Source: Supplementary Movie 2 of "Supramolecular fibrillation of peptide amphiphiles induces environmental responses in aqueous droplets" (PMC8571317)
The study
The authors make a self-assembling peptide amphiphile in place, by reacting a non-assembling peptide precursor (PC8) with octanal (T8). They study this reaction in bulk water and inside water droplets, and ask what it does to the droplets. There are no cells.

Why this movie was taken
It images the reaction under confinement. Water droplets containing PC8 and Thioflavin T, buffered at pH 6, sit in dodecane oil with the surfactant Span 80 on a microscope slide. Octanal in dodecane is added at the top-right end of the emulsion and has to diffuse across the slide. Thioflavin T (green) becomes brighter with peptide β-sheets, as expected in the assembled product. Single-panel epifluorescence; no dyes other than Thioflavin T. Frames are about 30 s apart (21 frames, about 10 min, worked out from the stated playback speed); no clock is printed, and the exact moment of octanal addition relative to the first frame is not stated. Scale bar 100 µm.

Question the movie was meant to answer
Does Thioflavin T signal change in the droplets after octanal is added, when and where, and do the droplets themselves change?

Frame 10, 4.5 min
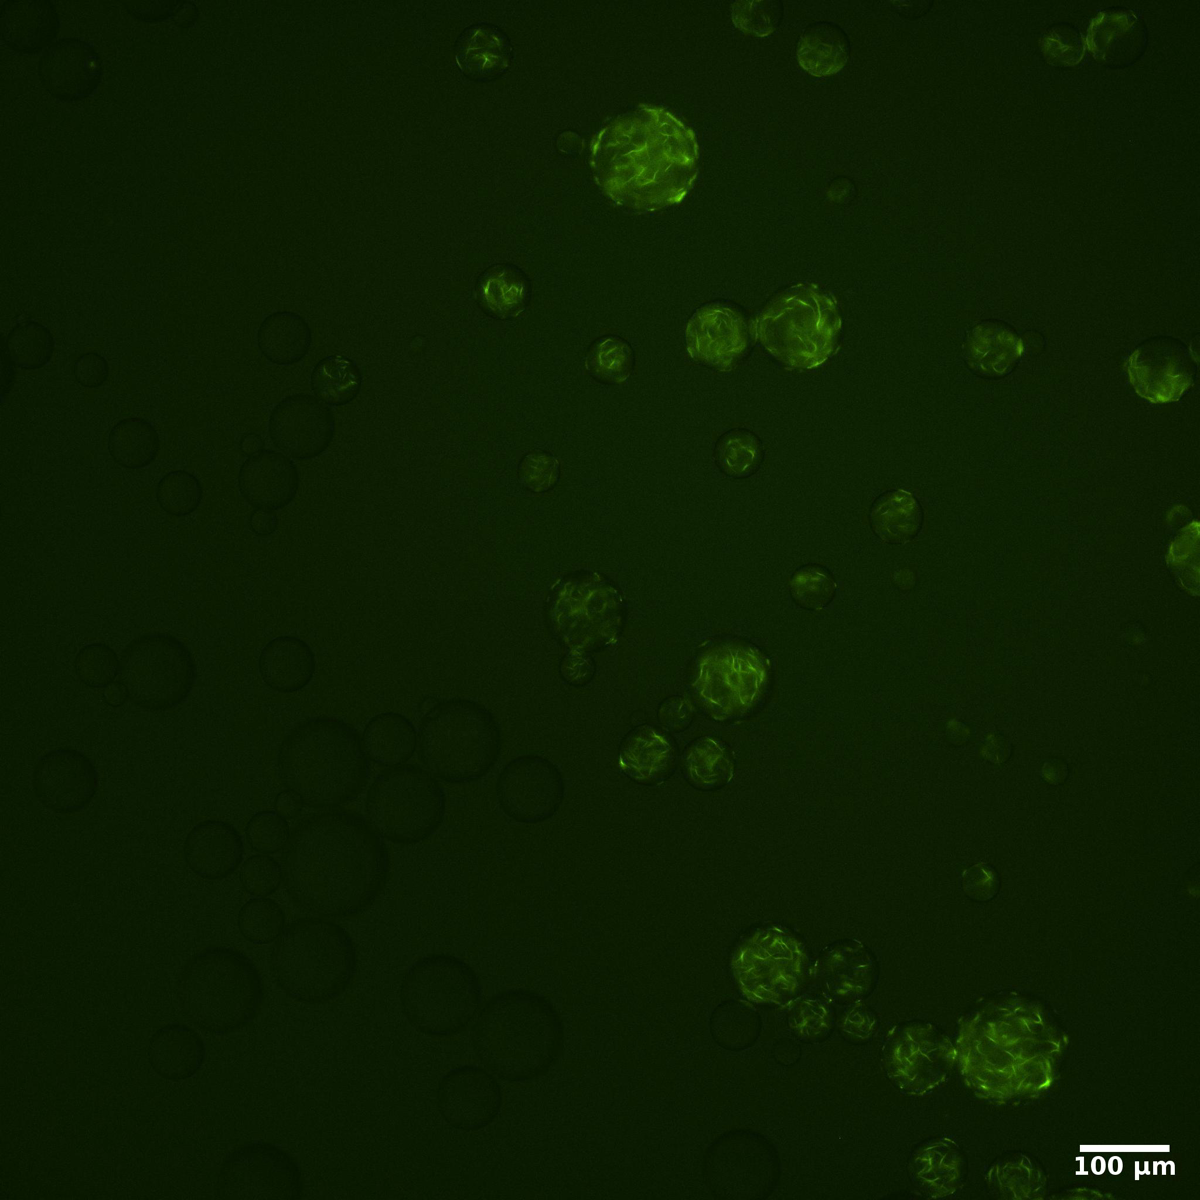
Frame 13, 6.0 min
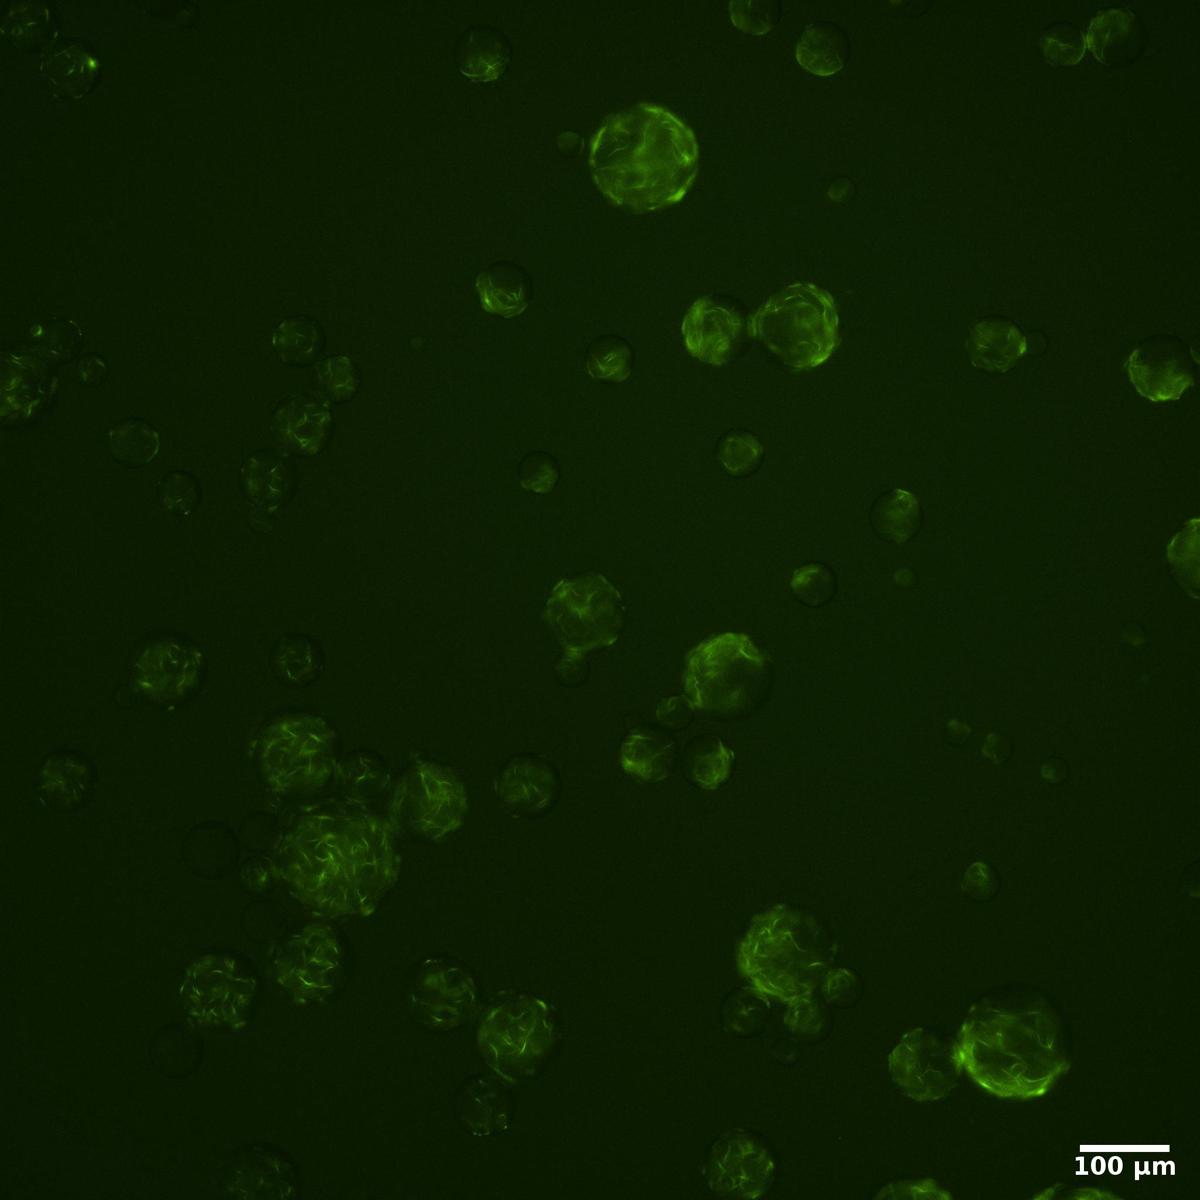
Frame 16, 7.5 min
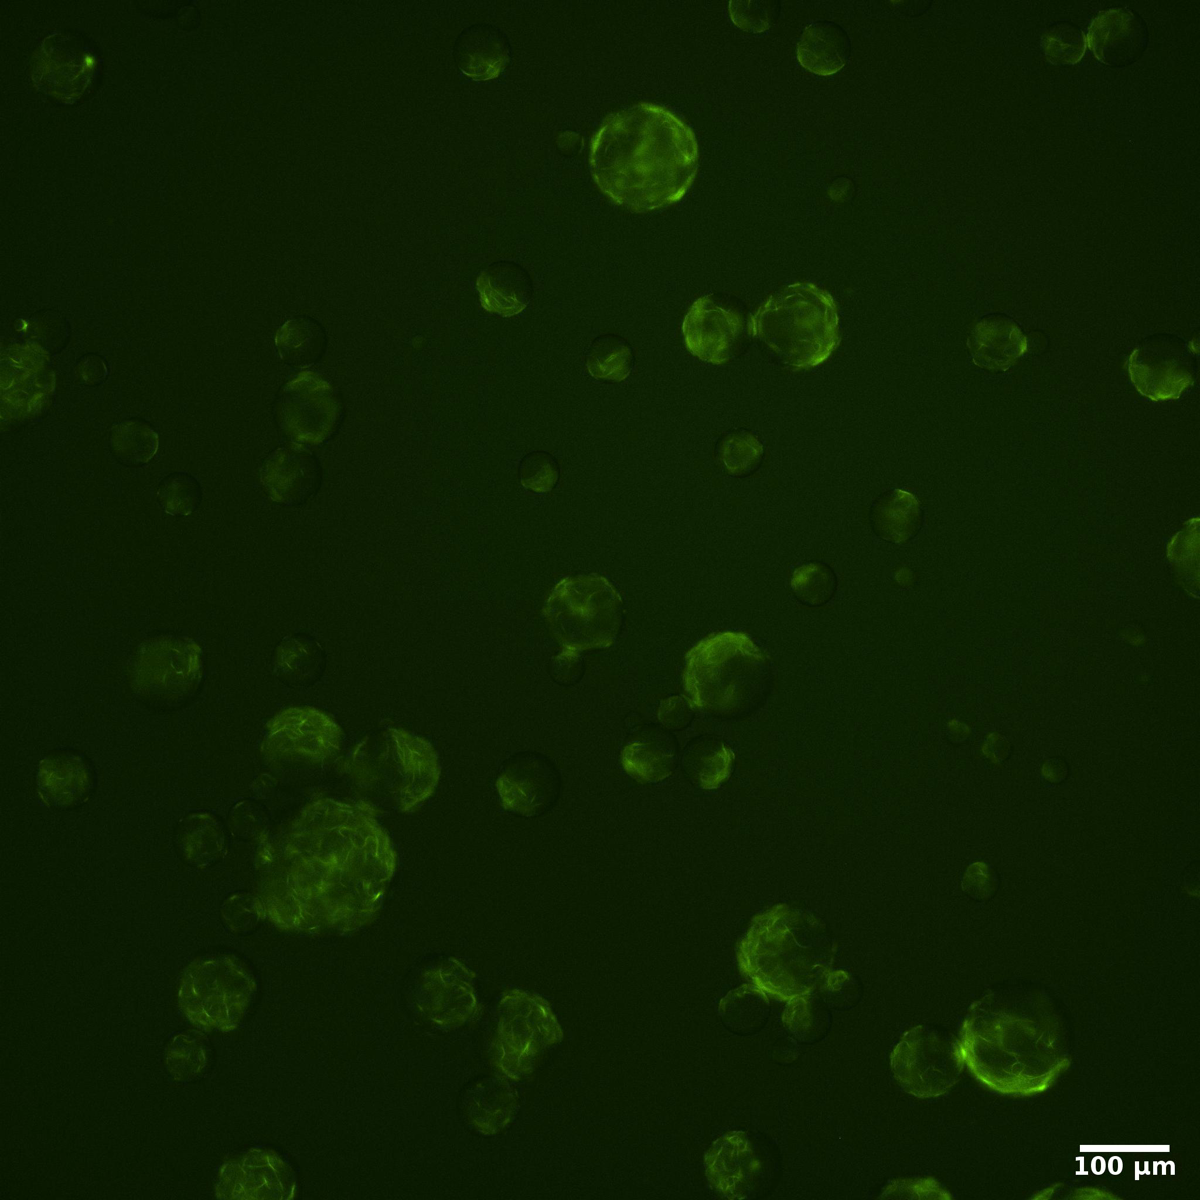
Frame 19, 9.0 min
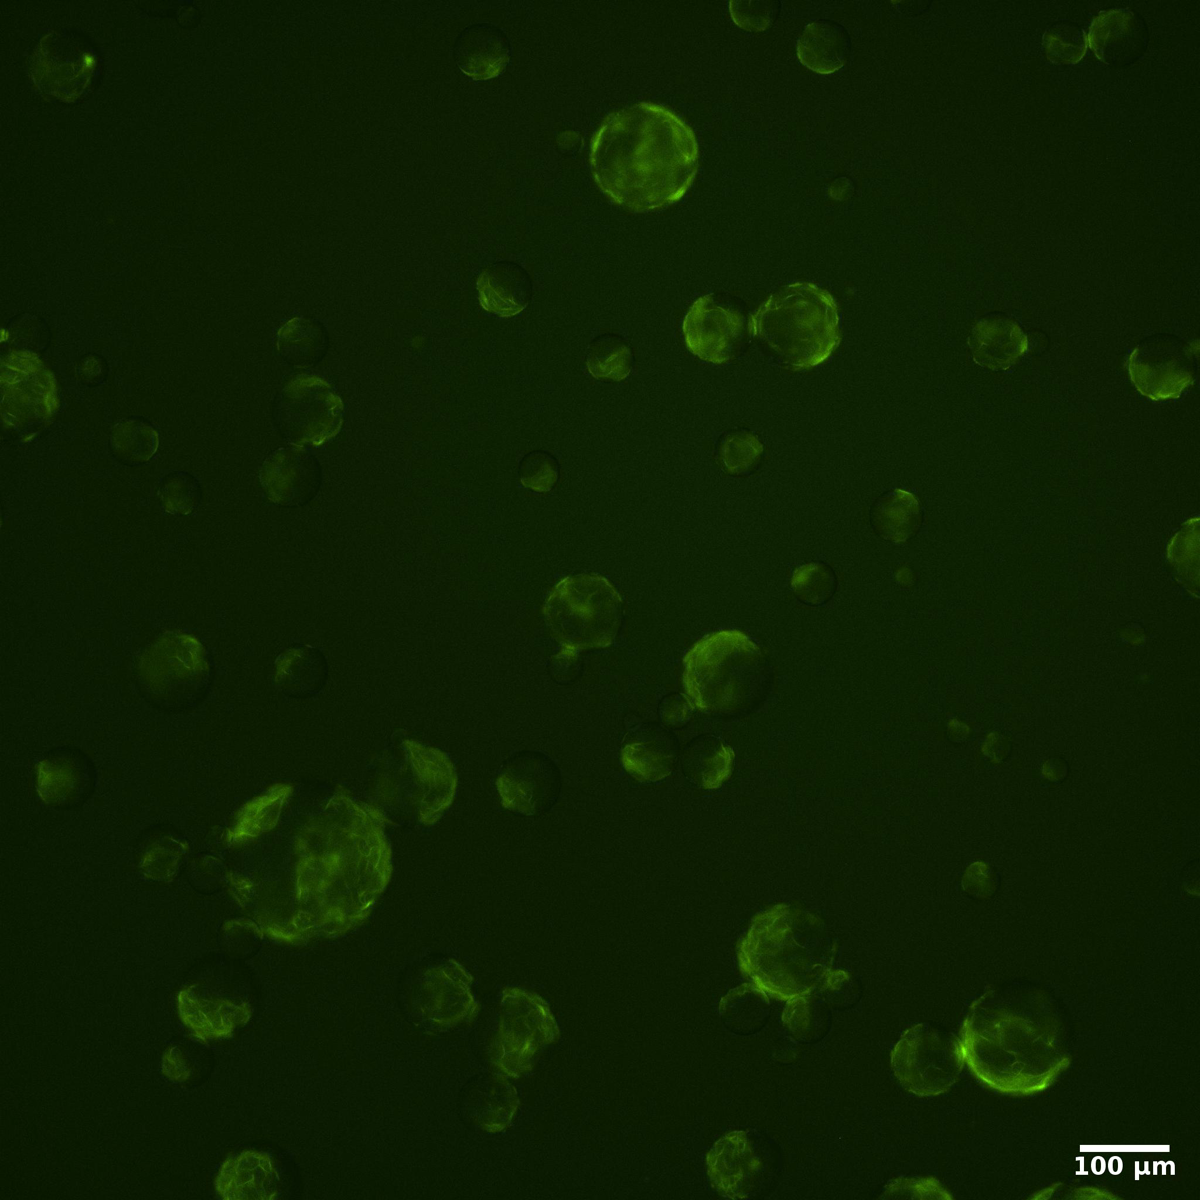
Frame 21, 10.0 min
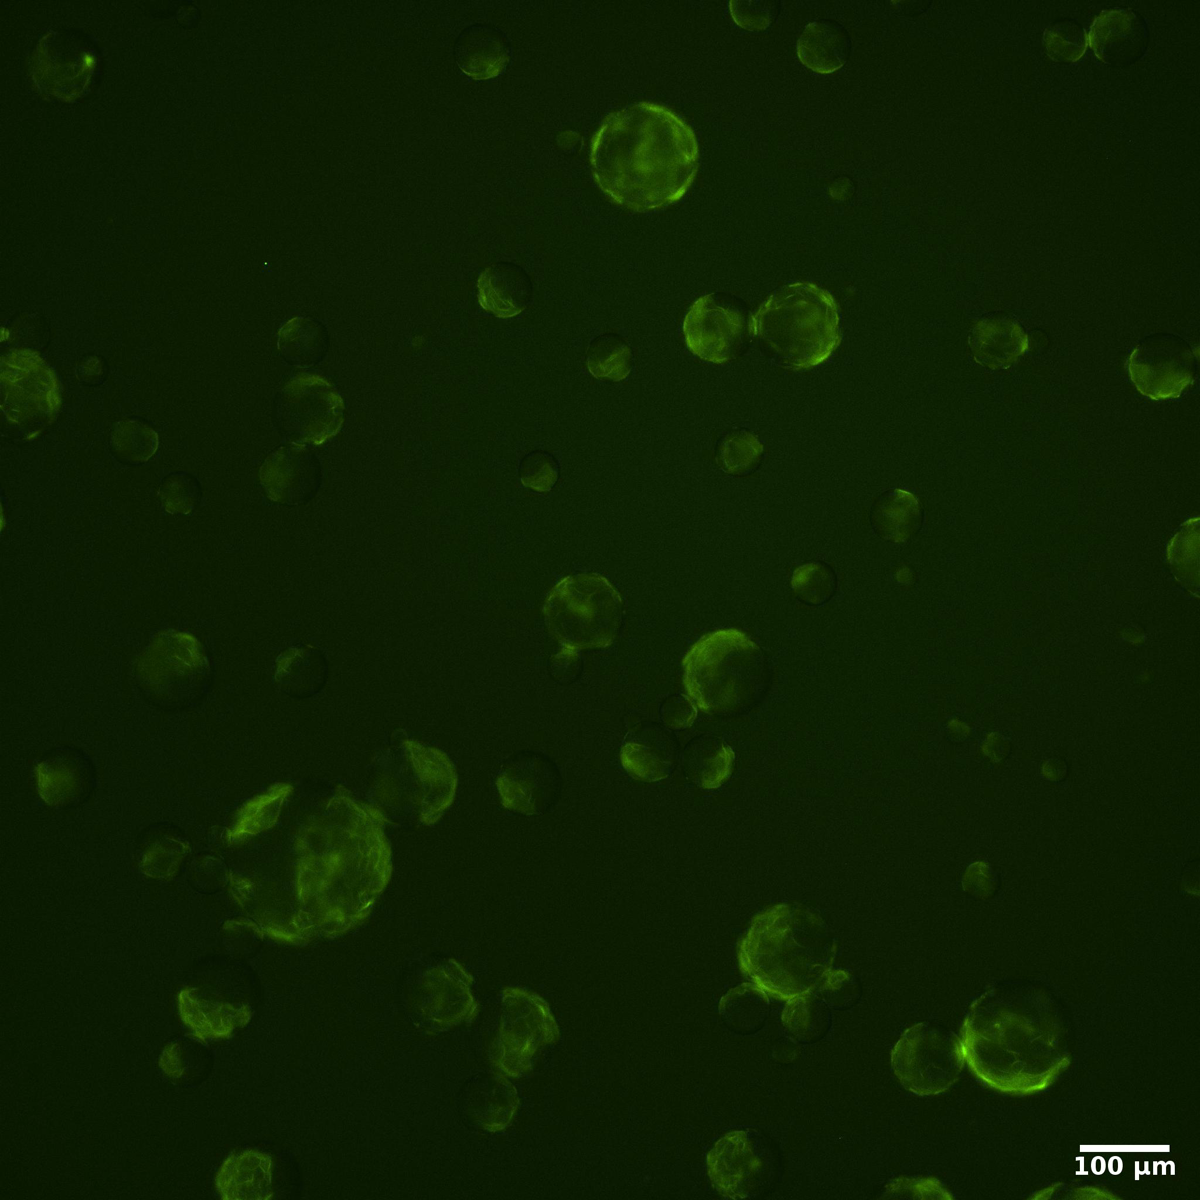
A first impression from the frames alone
The neighbour clears fibres from the side facing its partner before a late fusion. Seen: by 7.5 min the upper neighbour's fibres crowd toward its far side and the side facing the largest droplet is dim; the two are one droplet by 8.0 min. Both had been lit for about 1.5-2.5 min, so the fusion is not confined to onset. On the octanal-facing side, pairs with bright fibres at the contact stay separate. Inference: what may decide fusion is whether the contact is bare or covered by fibres, rather than network age alone, so contraction could reopen a fusion window. One caution: the other cluster neighbour also has a dim side toward the cluster but stays unfused, so bareness would not be sufficient.

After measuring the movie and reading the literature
One droplet emptied one side before merging
In one pair of fibre-filled water droplets the fibre mesh pulled away from the side facing the partner shortly before they merged, but only this one of seven merging pairs did so, and this movie cannot show that the bare side caused the merger.

What could not be tested comes first. With 30 s frames, clearing as a cause and clearing as the first stage of fusion look the same. Contact coverage and network age could not be separated. No calls remained to extend the count to other movies.

What is seen. As octanal reaches the far-side cluster, droplets fill with Thioflavin T-positive fibres. The upper neighbour of the largest droplet stays evenly filled until 7.0 min. Within the next 30 s its fibres collapse upward: the rim facing its partner falls from 16.6 to 1.0 and the far rim rises from 22.3 to 36.3, without loss of total signal. At 8.0 min the two are one droplet, the neighbour's fibres left as a clump. The reader saw this correctly. It is 1 of 7 fusions scored.

What it means. Emptying one side is ordinary here: 14 of 17 isolated droplets end with a nearly empty sector. The fibre mass points away from a neighbour in 9 of 17 contacts, as chance would give. A bare face was not required, since 4 of 7 fusions had fibres on both faces. It was not enough, since the right-hand neighbour kept a near-empty facing side and stayed separate. At the first lit frame, two pairs with contact signals of 8.1 and 11.4 fused while another at 12.2 did not. In the Rhodamine 6G movie, one pair fused through a contact about three times brighter than the lumen, though that dye promotes fusion.

What goes against me. The four pairs that never fused had late contact signals of 22.3 to 46.1, and 6 of 7 fused contacts were dimmer than all of them. One unfused contact was bright early. Thick fibre bridges may therefore hold droplets apart. They are mostly older, may build up because a pair failed to fuse, and are measured with less oil in the box. A droplet I used as an example of generic collapse cleared away from its neighbour, so it does not test bareness.

In print. The authors show this event in Movie 5 and Supplementary Fig. 8, call coalescence stochastic and credit fibre bundling between neighbours. They plot fibre enrichment at contacts, not against outcome. Polar contraction in droplets, gel contraction and stabilising bridges at contacts are each known.

The most likely account, inferred, is generic network collapse coinciding with a chance fusion in a crowded cluster. What is left as new is one uncommented example of clearing before a late fusion.

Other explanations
1. Bare or thinly covered contact permits fusion (reader): about 22%. For: the one clearing event; 6 of 7 fused contacts dimmer than all four late unfused ones. Against: 4 of 7 fusions had fibres on both faces; the bare-sided right neighbour did not fuse; age-matched contacts of similar brightness had opposite outcomes; the Rhodamine 6G pair fused through a contact of 175-204 grey levels against 61-70 in the lumen (1 event, dye known to promote fusion, channel bleed not excluded).
2. Fusion had already begun at frame 16 and the clearing is a consequence: about 15%. Two bodies still seem outlined, but the contact rim is hard to resolve. Not testable at 30 s.
3. Focus, bleaching or display artefact: below 3%.
4. Source paper's mechanism, cortical fibre bundling between neighbours drives fusion: fits the four fusions with fibres on both faces, not obviously this one; nanofibres below epifluorescence resolution could remain at the face. It may act alongside the main account.

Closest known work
Nearest, opened: PMC8571317 (source) films and prints the same event and credits fibre bundling at contacts; it does not compare contact coverage with outcome. 
PMC11948060 (opened, passages): in poorly covered Pickering emulsions particle bridges at contacts prevent coalescence while the rest is bare. Same principle as the reader's; particles, no contracting network, no reopening. 
PMC7173961 (opened, passages): contracting actomyosin in water-in-oil droplets becomes polar; motor driven, no fusion in passages read. 
PMC9299832 (opened, passages): supramolecular gels contract by fibre-fibre interaction and expel water; bulk gels. 
PMC11736840 and PMC5974351: search-result openings only. 
What is left as new: one uncommented example of facing-side clearing within 60 s before a late fusion.

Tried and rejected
Bleaching and display scaling (total ThT rose). Clearing directed away from partners (9 of 17 contacts). A common direction: 11 of 17 isolated droplets have fibre mass to the left, away from the octanal side; Rayleigh R 0.27, p about 0.28, so not significant, but 17 droplets give little power. A strict contact-brightness threshold: no clean split, since one fused contact (24.0) exceeds an unfused one (22.3), and pairs unfused at earlier frames go down to 3.4; the graded trend remains. Limits: circles placed by hand, projected images, negative sector ratios from dark droplet rims, some offsets too small for a meaningful angle. A check failed and gave no data.

